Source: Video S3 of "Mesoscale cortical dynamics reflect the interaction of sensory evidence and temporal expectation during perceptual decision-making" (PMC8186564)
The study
The authors train head-fixed, food-restricted mice to lick for reward when a noisy drifting grating speeds up for a sustained period, and use wide-field calcium imaging to follow activity across the dorsal cortex during the task.

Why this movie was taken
It is part of the basic description of activity at the start of a trial, when a grey screen is replaced by the baseline grating. Mice express the calcium sensor GCaMP6s in excitatory cortical neurons. Each map is an average over many trials, not a single recording: left, trained mice (6 animals); right, naive mice not trained on the task (3 animals). Colour is z-scored fluorescence (z-dF/F, corrected for blood-flow signals and for the level before the event): red above zero, blue below, scale -0.75 to 0.75. Black lines are cortical area borders from the Allen mouse brain atlas. A printed clock gives time from stimulus onset in ms (not visible in the first frame shown). Corrected imaging rate 25 Hz; playback 0.5x speed. Scale bar 1 mm.

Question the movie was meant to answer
Where and when does dorsal cortical activity change around the onset of the baseline stimulus, and how do trained and naive mice compare?

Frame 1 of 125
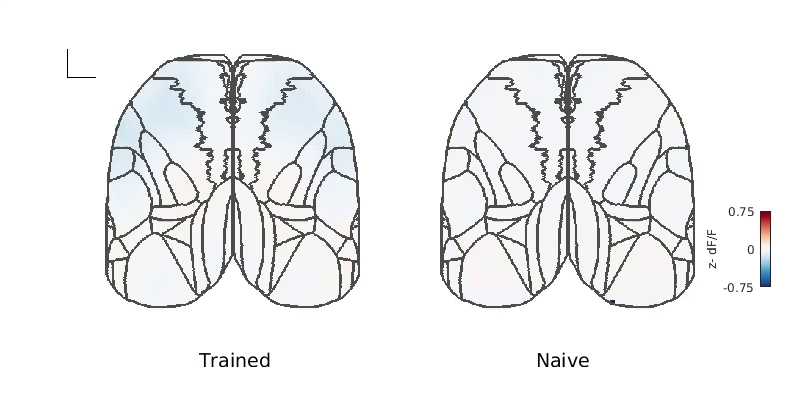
The system is the mouse dorsal cortex, a bilateral sheet running from frontal motor areas, through somatosensory cortex, to the visual areas at the back. Its excitatory neurons carry GCaMP6s, which brightens when spiking lets calcium in. Each point pools many cell bodies and the surrounding axons and dendrites, so the maps report population activity, smoothed by the sensor's slow decay. Normally, a grating drives retina, thalamus and primary visual cortex, then higher visual areas. In trained mice, the grating's appearance also starts a trial in which they must watch for a speed increase and withhold licking until it comes. The experiment asks whether that learned meaning changes which areas respond, and when.

No stimulus response is visible yet; the clock is absent, but this is probably the grey-screen period. The naive cortex sits almost at zero, with no regional pattern beyond a trace in visual cortex. The trained cortex is not quite flat: frontal motor cortex and adjoining lateral somatosensory cortex lie slightly below baseline in both hemispheres, while medial somatosensory cortex is barely above it. The dip could reflect quieter orofacial motor circuits as mice await the trial, or activity still settling after earlier movement; baseline-corrected averages cannot separate these or show inhibition directly.

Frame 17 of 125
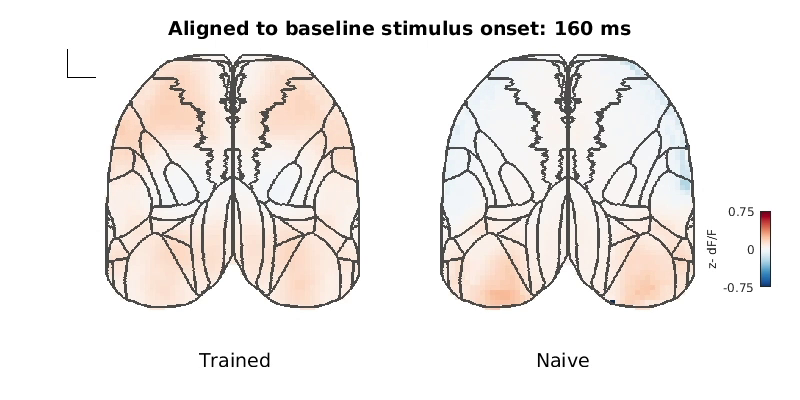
The grating has now reached visual cortex in both groups, but trained frontal cortex was already changing beforehand. In trained mice, lateral frontal motor and adjoining lateral somatosensory cortex climb from below zero, cross it around -280 to -160 ms, and are clearly positive by -40 ms, too early to be evoked by the grating. The starting dip therefore looks like the low end of a ramp centred by baseline correction rather than suppression. The ramp probably reflects anticipation of the trial or preparatory orofacial activity; naive frontal cortex stays flat before onset.

Between 80 and 120 ms, visual areas switch on bilaterally in both groups, consistent with retina-to-thalamus-to-cortex delay plus sensor rise time. By 160 ms naive activity is strongest in posterior primary visual cortex, whereas the trained response is weaker there but extends through higher visual and retrosplenial areas. Trained frontal activity also strengthens, perhaps adding a learned stimulus response to the ramp, while medial somatosensory cortex stays near or slightly below zero.

The naive lateral-edge decrease is not a slow cortical event. It appears in a single 40 ms step just after onset, and trained lateral cortex dips at the same moment. That is too abrupt for blood flow and too early for a visual response, so it is probably an optical effect of the screen changing.

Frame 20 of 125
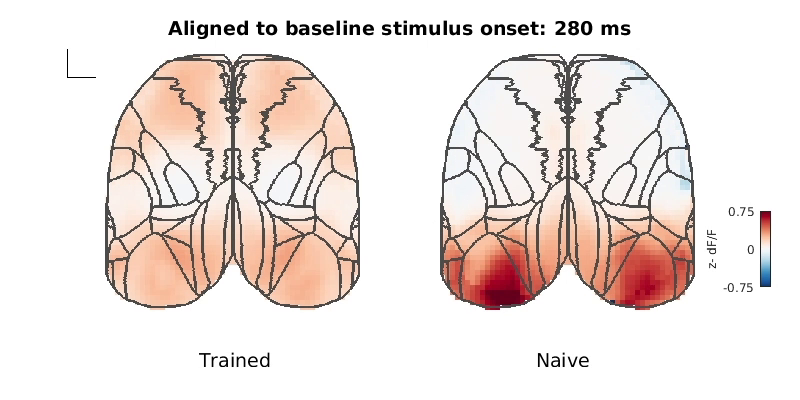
Naive visual cortex now mounts a large sensory response. Activity in posterior V1 climbs steeply from 160 to 280 ms, reaching the top of the scale in one hemisphere. Surrounding higher visual and retrosplenial areas rise more weakly, as expected if thalamic drive to V1 is relayed outward, although scattered light and parallel inputs also contribute. The posterior focus probably reflects retinotopy, and the hemispheric difference could come from screen position or averaging only three mice. Naive lateral motor cortex stays flat, with just a faint rise in the midline motor strip in front of retrosplenial cortex.

Trained mice now add a frontal response locked to the grating. Anterior midline frontal cortex (medial secondary motor and cingulate), which had taken little part in the pre-onset ramp, rises about threefold, from 0.04 to 0.13 on the z scale, and lateral frontal cortex rises from 0.15 to 0.22. In mice doing a visual choice task, secondary motor cortex is activated about 50 ms after V1, whether or not the animal responds (PMC8324299), so this is probably visual input reaching frontal cortex on top of the ramp.

Trained visual cortex roughly doubles but stays far below the naive level, with anteromedial and posteromedial areas at least matching V1. Familiarity with the grating or behavioural state could explain the smaller response. Z-scoring could also shrink it if task-related fluctuations are larger in trained mice, so it does not by itself show weaker spiking.

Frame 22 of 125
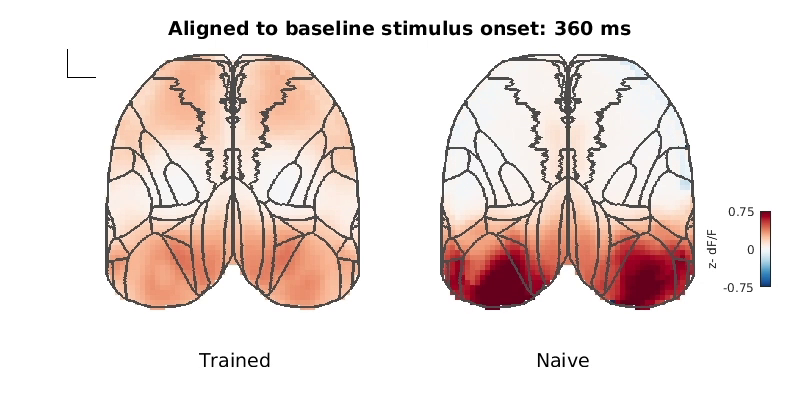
Naive visual cortex is still accumulating activity: between 280 and 360 ms the V1 response reaches the top of the scale in both hemispheres, and medial and lateral higher visual areas and retrosplenial cortex climb with it. The grating keeps moving, so continued thalamic drive and local recurrent excitation probably sustain firing, while slow GCaMP6s adds up calcium from earlier spikes; the rising signal need not mean a rising spike rate. The weaker hemisphere has largely caught up, although clipping now hides any difference at the peaks. Anterolateral V1 remains less active in one hemisphere, consistent with uneven retinotopic drive.

A midline motor and cingulate strip just in front of retrosplenial cortex also responds, and equally in both groups, reaching about 0.10 on the z scale. Drifting gratings activate this region even in lightly anaesthetised mice (PMC4458613), so it is probably a visual response that needs no training. The anterior midline and lateral frontal response is different: it is strong only in trained mice.

Trained visual and retrosplenial cortex keep rising, V1 to about 0.32, still roughly half the naive level or less. Trained frontal cortex is still climbing too, but more slowly than before, so its response is maturing while visual activity continues to build. These different time courses suggest that frontal activity does not simply track the visual response.

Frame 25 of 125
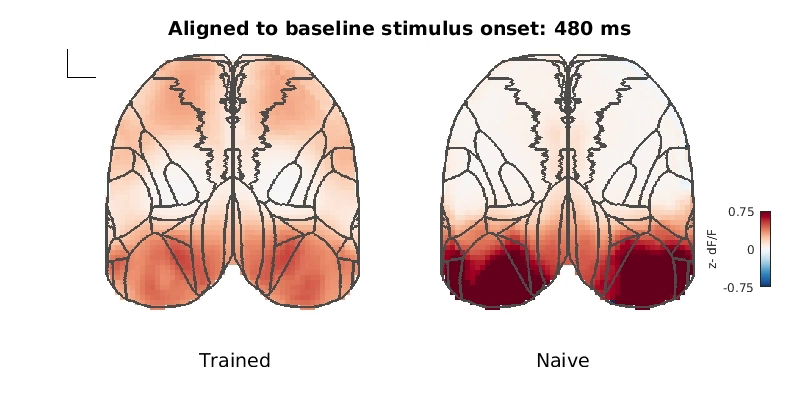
Naive visual cortex keeps accumulating calcium, and between 360 and 480 ms the top-of-scale zone widens from posterior V1 across most of V1 and into neighbouring higher visual areas. This is probably a growing response crossing the display limit at progressively weaker sites rather than a wave travelling through cortex, because those sites were already active. Continued grating drive, recurrent excitation and slow GCaMP6s decay would all contribute. Anterolateral V1 in one hemisphere still lags, supporting uneven retinotopic drive. Naive lateral motor cortex stays near zero, the shared midline strip has levelled off, and the lateral-edge dip has mostly faded, so there is no sign of sustained suppression.

Trained visual cortex also climbs steadily but remains well below the naive level. Two non-visual changes accompany it. Nose and whisker somatosensory cortex begins a second rise, the whisker area doubling from about 0.06 to 0.12, well after the first frontal response; it may report facial movement provoked by the grating. Lateral frontal cortex gains a little more, while anterior midline frontal cortex stops rising at about 0.15.

Medial somatosensory cortex stays near zero, so the rise is visual and orofacial rather than a cortex-wide arousal signal.

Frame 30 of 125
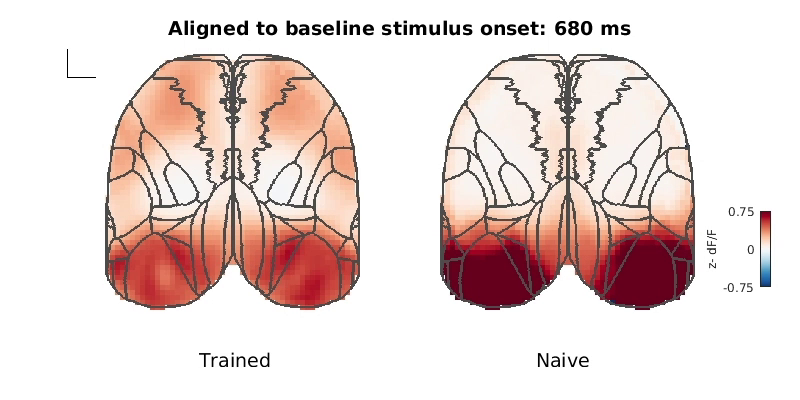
The grating is still driving visual cortex in both groups 680 ms after onset, and the trained response is closing on the upper part of the scale. Trained V1 and its medial and anterolateral higher visual areas climb steadily together, consistent with sustained thalamic drive and recurrent exchange between areas, summed by slow GCaMP6s. A stronger posterior V1 focus in one hemisphere and a weaker patch in the other probably reflect uneven retinotopic drive. The trained response is therefore slower and smaller, not absent.

Naive anterolateral V1, which lagged in one hemisphere, now reaches the display limit too, so those neurons were driven more weakly, not left out. Clipping over nearly all of V1 hides whether its peak is still rising, but unclipped naive retrosplenial cortex has stopped climbing.

Trained frontal cortex is now splitting. The lateral part still gains slightly, whereas the anterior midline part, which answered the grating onset, starts to fall, so it behaved as a transient while lateral activity persists. Mouth, nose and whisker somatosensory cortex strengthens clearly, by about a quarter to a half, perhaps with facial movement or licking preparation. Medial somatosensory cortex stays near zero. In naive mice only the faint midline motor strip remains above a trace.

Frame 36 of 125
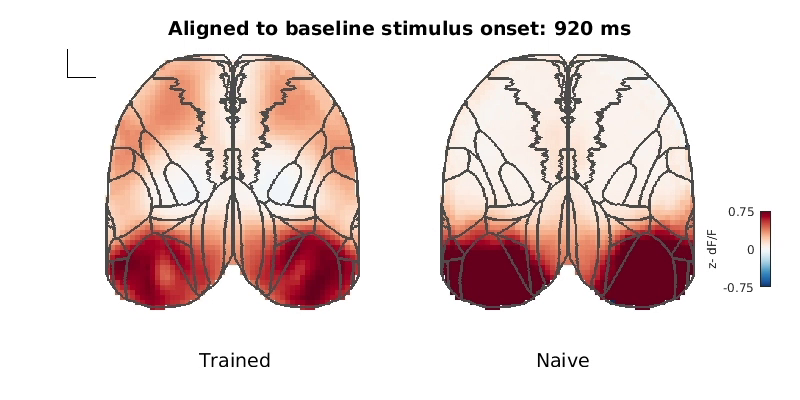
Trained visual cortex is still accumulating activity almost a second after onset. Between 680 and 920 ms V1 and the adjoining higher visual areas climb steadily, and lateral V1 in one hemisphere and an oblique posterior band in the other approach the top of the scale. The rise is uneven: a weak patch within V1 persists in one hemisphere and a paler strip in the other. Its fixed position argues against a travelling wave and favours local differences, probably retinotopic drive or surround suppression, though a vessel could contribute. Continued thalamic drive and recurrence, summed by slow GCaMP6s, could explain the climb; growing task engagement is another possibility.

Naive V1 remains clipped and its medial higher visual neighbours hold steady, but retrosplenial cortex has already lost about a fifth of its signal, from 0.32 to 0.25. The naive response is therefore at a plateau and beginning to fade at its weakest, most remote edge, while the trained one still builds.

Trained lateral frontal cortex is almost level and lateral somatosensory cortex gains a little, while anterior midline frontal cortex nearly halves, from 0.12 to 0.07. The grating's appearance thus evokes a passing midline response, whereas lateral frontal and orofacial areas are held active. Medial somatosensory cortex stays marginally below zero, again arguing against a uniform arousal rise.

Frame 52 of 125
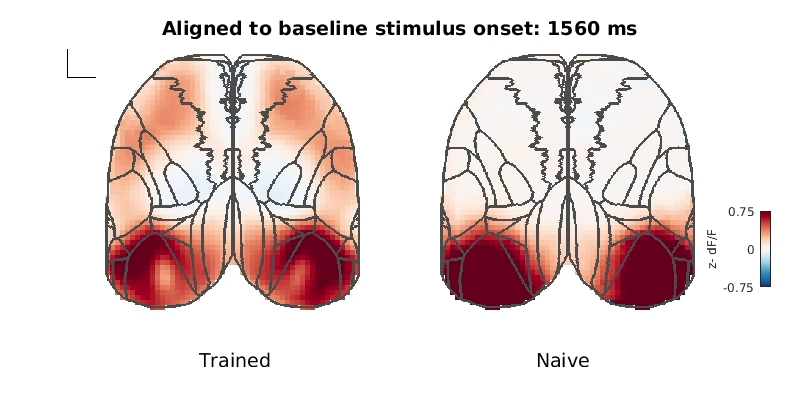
Visual cortex is moving from build-up to uneven maintenance while the grating continues. In trained mice, anterolateral V1 and adjoining lateral higher visual areas reach the display limit by about 1040 to 1120 ms, and the response peaks near 1.2 s. Posterior V1 then falls back, the weak patches become weaker and medial visual areas ease slightly, while the most anterior lateral areas keep rising. The response therefore sharpens into a lateral focus instead of rising everywhere. Local adaptation or surround suppression could trim some sites while retinotopic drive sustains others; the maps cannot separate these.

The naive response is now past its plateau at the edges: medial V1 drops below the limit, clearly in one hemisphere, medial higher visual areas lose about a quarter to a third of their signal, and retrosplenial cortex falls from 0.25 to 0.09. This probably reflects adaptation to continued motion, although clipping hides the core.

Trained lateral frontal cortex holds its plateau, while midline frontal cortex completes its fall to around or just below zero and medial somatosensory cortex dips slightly further. Sustained activity is therefore regionally selective, perhaps reflecting task engagement or orofacial preparation. The naive midline motor strip also fades to near zero, as expected of a response to the grating's appearance.

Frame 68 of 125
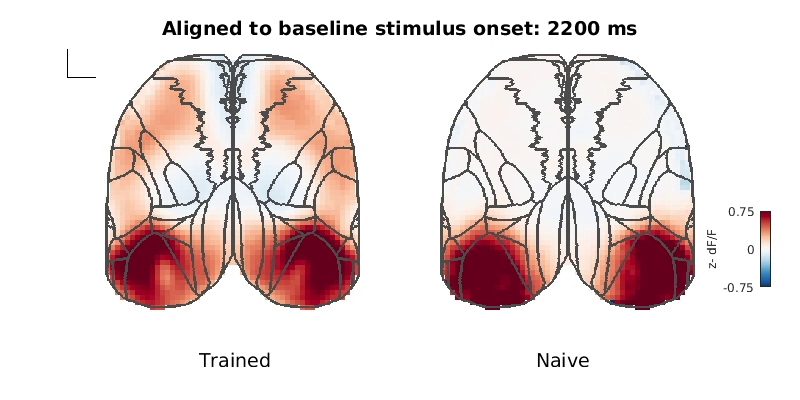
Naive visual cortex is now slowly losing activity although the grating is still being shown. Medial V1 keeps slipping below the display limit, first in one hemisphere and by about 2000 ms faintly in the posterior core of the other, while the medial visual and retrosplenial flanks fade toward baseline. This supports adaptation, probably synaptic depression and spike-frequency adaptation under constant drive. Falling arousal after a surprising onset is another possibility.

Trained visual cortex does the opposite in part. After its posterior loss it recovers in central and lateral V1, most clearly between about 1880 and 2200 ms, and the zone at the display limit grows by about a third in both hemispheres. Medial visual areas still ease. Simple fatigue of the visual pathway would not produce a rebound, so something is countering adaptation, perhaps growing engagement as mice wait for a speed change, or eye and facial movements; the maps cannot tell. The weak V1 patches persist.

Trained lateral frontal cortex holds with only slight weakening, while midline frontal cortex sinks further below zero. That split suggests selective maintenance, with lower medial activity perhaps linked to waiting, though not proof of inhibition. Naive motor cortex stays near zero; the returning lateral-edge dip in one hemisphere may again be optical residue.

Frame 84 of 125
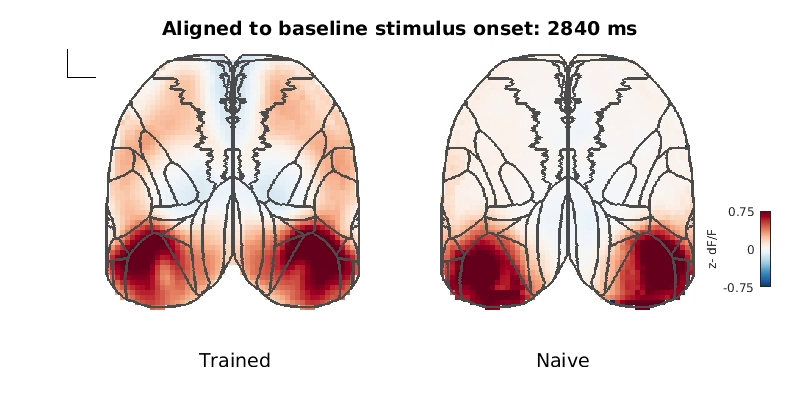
Naive V1 continues to adapt to the ongoing grating, and it does so unevenly. A posteromedial patch that had only begun to fade at 2200 ms grows steadily in one hemisphere. In the other, the sub-limit strip of medial V1 broadens laterally, while lateral V1 and a thin posterior rim stay clipped. The remaining response increasingly resembles the trained one, with a strong lateral focus and a weak medial patch. That similarity suggests the weak patches owe more to retinotopic drive, surround suppression or local adaptation than to learning. Naive retrosplenial cortex settles at or barely below zero.

Trained visual cortex eases only slightly, and lateral frontal cortex weakens a little more, so any preparatory or engagement-related activity is waning slowly rather than ending. Midline frontal and medial somatosensory cortex stay below zero.

The naive lateral-edge dip disappears by about 2640 ms as frontal and lateral somatosensory cortex drift faintly positive, more in one hemisphere. With three mice, this could be arousal, movement or residual blood-flow signal.

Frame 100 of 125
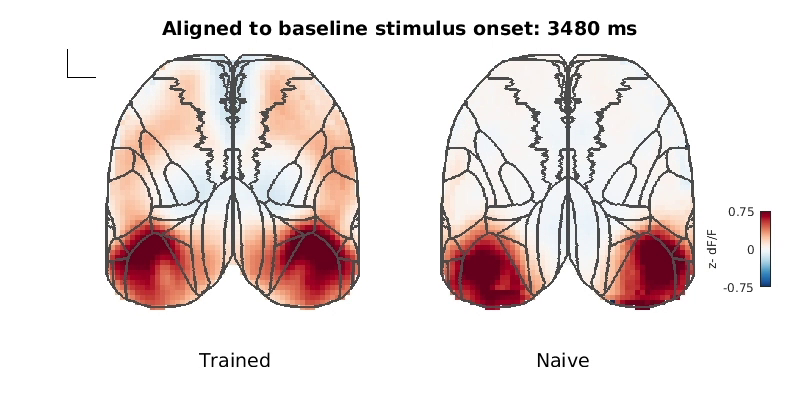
Both cortices are now close to a sustained response to the grating, with slow losses continuing in each. Naive V1's clipped core contracts toward lateral V1 in both hemispheres between 2840 and 3480 ms, and its borders with lateral higher visual areas soften. The loss is gradual and far slower than the onset, as expected if synaptic depression and spike-frequency adaptation settle against continued thalamic drive, though waning arousal could add to it.

Trained visual cortex is no longer clearly steadier than naive. It brightens briefly around 3160 ms, mainly in central V1 of one hemisphere, then eases, and by 3480 ms the clipped focus of the other hemisphere has shrunk by about a quarter as posterior V1 weakens. Adaptation therefore seems to act in trained cortex too, interrupted by small recoveries. The lateral focus and weak V1 patches stay in place. Lateral frontal cortex thins a little further, mainly in one hemisphere, while nose and whisker somatosensory cortex holds and midline frontal cortex stays below zero. This persistence fits continued engagement or orofacial preparation while mice wait.

The faint naive frontal rise is gone by about 3040 ms and the lateral-edge dip returns in one hemisphere, but lateral somatosensory cortex in the other stays slightly positive. These are probably small drifts or residual blood-flow signal rather than recruitment.

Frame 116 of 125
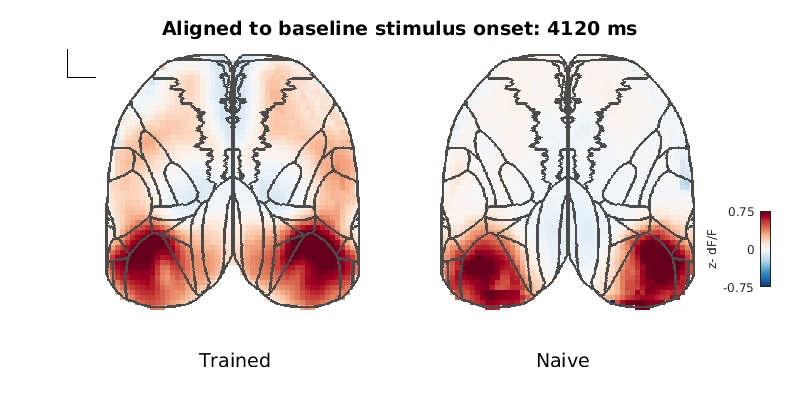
Naive visual cortex is still adapting, and naive retrosplenial cortex slips further below baseline. V1's clipped core contracts steadily in one hemisphere, leaving a central focus and a small posterior patch, while the lateral core in the other shrinks only slightly. Uneven local adaptation under constant grating drive remains the likeliest cause.

The retrosplenial decline is bilateral, clearer from about 3800 ms, and shallow, about 0.04 on the z scale. Neighbouring medial visual areas fall at the same time, so reduced visual input is a simple explanation. Falling arousal or movement could add, since running modulates retrosplenial neurons more strongly than V1 (PMC7438634). Residual blood-flow signal from the large midline vessels is also possible, so the dip alone does not show inhibition.

Trained visual cortex hardly changes, and its retrosplenial cortex shows no matching decline. The trained frontal and orofacial pattern is becoming lopsided: mouth somatosensory cortex has returned almost to baseline in one hemisphere and lateral frontal cortex there keeps thinning, while both hold better on the other side. A one-sided loss could reflect posture or tongue and jaw preparation toward one side, or an optical edge effect. Nose and whisker areas stay active in both hemispheres and midline frontal cortex stays below zero, consistent with continued waiting or engagement. Naive frontal cortex only drifts around zero.

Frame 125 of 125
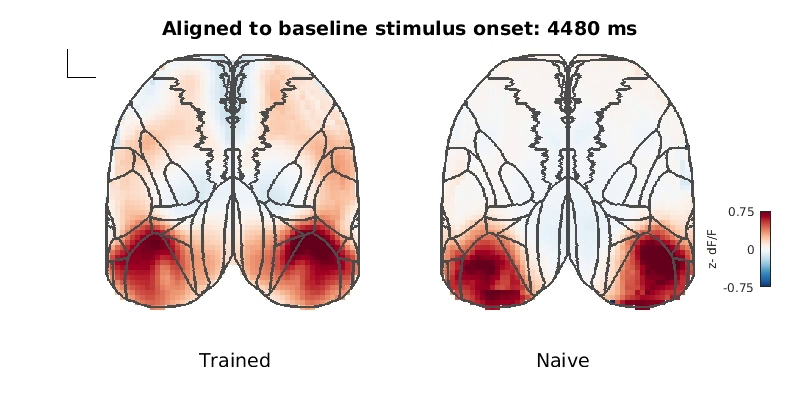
Trained visual cortex now loses activity more quickly than in the preceding second. Its lateral focus, spanning anterolateral V1 and adjoining higher visual areas, drops below the display limit across most of one hemisphere's core and shrinks by roughly 40% in the other between 4120 and 4480 ms, while posterior V1 eases too. Adaptation, which had already trimmed posterior trained V1, probably now reaches its strongest site. Alternatively, engagement may be waning, or the set of trials in the average may change as some end. The weak V1 patches keep their positions.

Naive V1 eases only marginally, so its adaptation is nearly settled, and the retrosplenial dip stops deepening. Naive frontal cortex still hovers around zero.

Trained lateral frontal cortex thins slightly in one hemisphere, where mouth somatosensory cortex is now at baseline, but it outlasts onset by more than four seconds. Across the movie, both groups thus share a sustained visual response and a brief posterior midline motor response. Only trained mice show the early lateral frontal ramp, the passing anterior midline response and the persistent lateral frontal and orofacial activity, consistent with learned anticipation or preparation.

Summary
Dorsal cortex receives the grating through retina and thalamus. V1 exchanges this input with higher visual areas, while frontal cortex can carry trial expectation or preparation. GCaMP6s reports pooled, slowed excitatory activity. Trained lateral frontal motor and lateral somatosensory cortex rose from below zero before onset, becoming positive around -280 to -160 ms. Visual cortex switched on in both groups between 80 and 120 ms. Naive V1 rose steeply, reaching the display limit by 280 to 360 ms; retrosplenial cortex faded from about 0.7 s and medial V1 from about 1.5 s, probably through adaptation. Trained visual cortex rose more slowly, peaked near 1.2 s, lost posterior V1 activity, partly recovered by 2.2 s, then declined slowly, faster after 4120 ms. A posterior midline motor strip responded briefly in both groups. In trained mice alone, anterior midline frontal cortex also responded, peaking near 400 ms and falling below zero by 1.6 s, while nose and whisker somatosensory cortex rose to about 1 s. Trained lateral frontal activity thinned but persisted, more weakly in one hemisphere, to 4480 ms. Naive retrosplenial cortex ended slightly negative.

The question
The movie answers this partly. Where and in what order activity changes is clear. Visual areas begin to respond together in both groups (frames 16 and 17), then climb more steeply and further in naive mice (frames 22 and 36), and look more similar later (frames 84 and 125). Only trained mice show widespread frontal and lateral somatosensory activity: a lateral ramp before onset (frames 1 to 13), an anterior midline response to onset (frames 17 to 25), and lateral activity lasting over four seconds. Exact latencies, true peaks and group significance remain unclear: GCaMP6s is slow, the scale clips, z-scoring affects amplitude, and averages of six and three mice hide variability. A one-step lateral dip just after onset is probably optical. The movie cannot show whether learning, movement or arousal causes the differences.

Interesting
1. Trained lateral frontal cortex ramps before the grating appears. This could be anticipation, facial movement, or recovery after earlier movement. In the study's two example trials the mouse is nearly still from about 2 s before onset, which weakly favours anticipation. I am confident of the rise, not its cause. Randomising grey-screen duration, tracking the face, and imaging the same mice before and after training would test it.

2. Trained frontal cortex splits: the midline part answers the onset briefly and then falls below zero, while the lateral part stays raised. The study's lick-aligned maps look different, strongest in midline frontal cortex and spreading to medial somatosensory cortex, so licking alone is unlikely to explain the lateral activity. In a delayed-licking task, anticipatory movements explained most delay activity except a focal lateral frontal signal (PMC8285666). I am confident of the split, less of its meaning. Movement regression, spiking recordings and local silencing would test it.

3. Naive retrosplenial cortex falls from 0.33 to slightly below baseline, whereas trained retrosplenial cortex falls from 0.27 but stays near 0.1; its most anterior part ends just below zero in both groups. Engagement may sustain the trained signal, but retrosplenial cortex also follows neighbouring medial visual areas, and the final dip could be blood-flow residue; confidence is low. Tracking pupil and running, GFP control mice and passive viewing by trained mice would help.

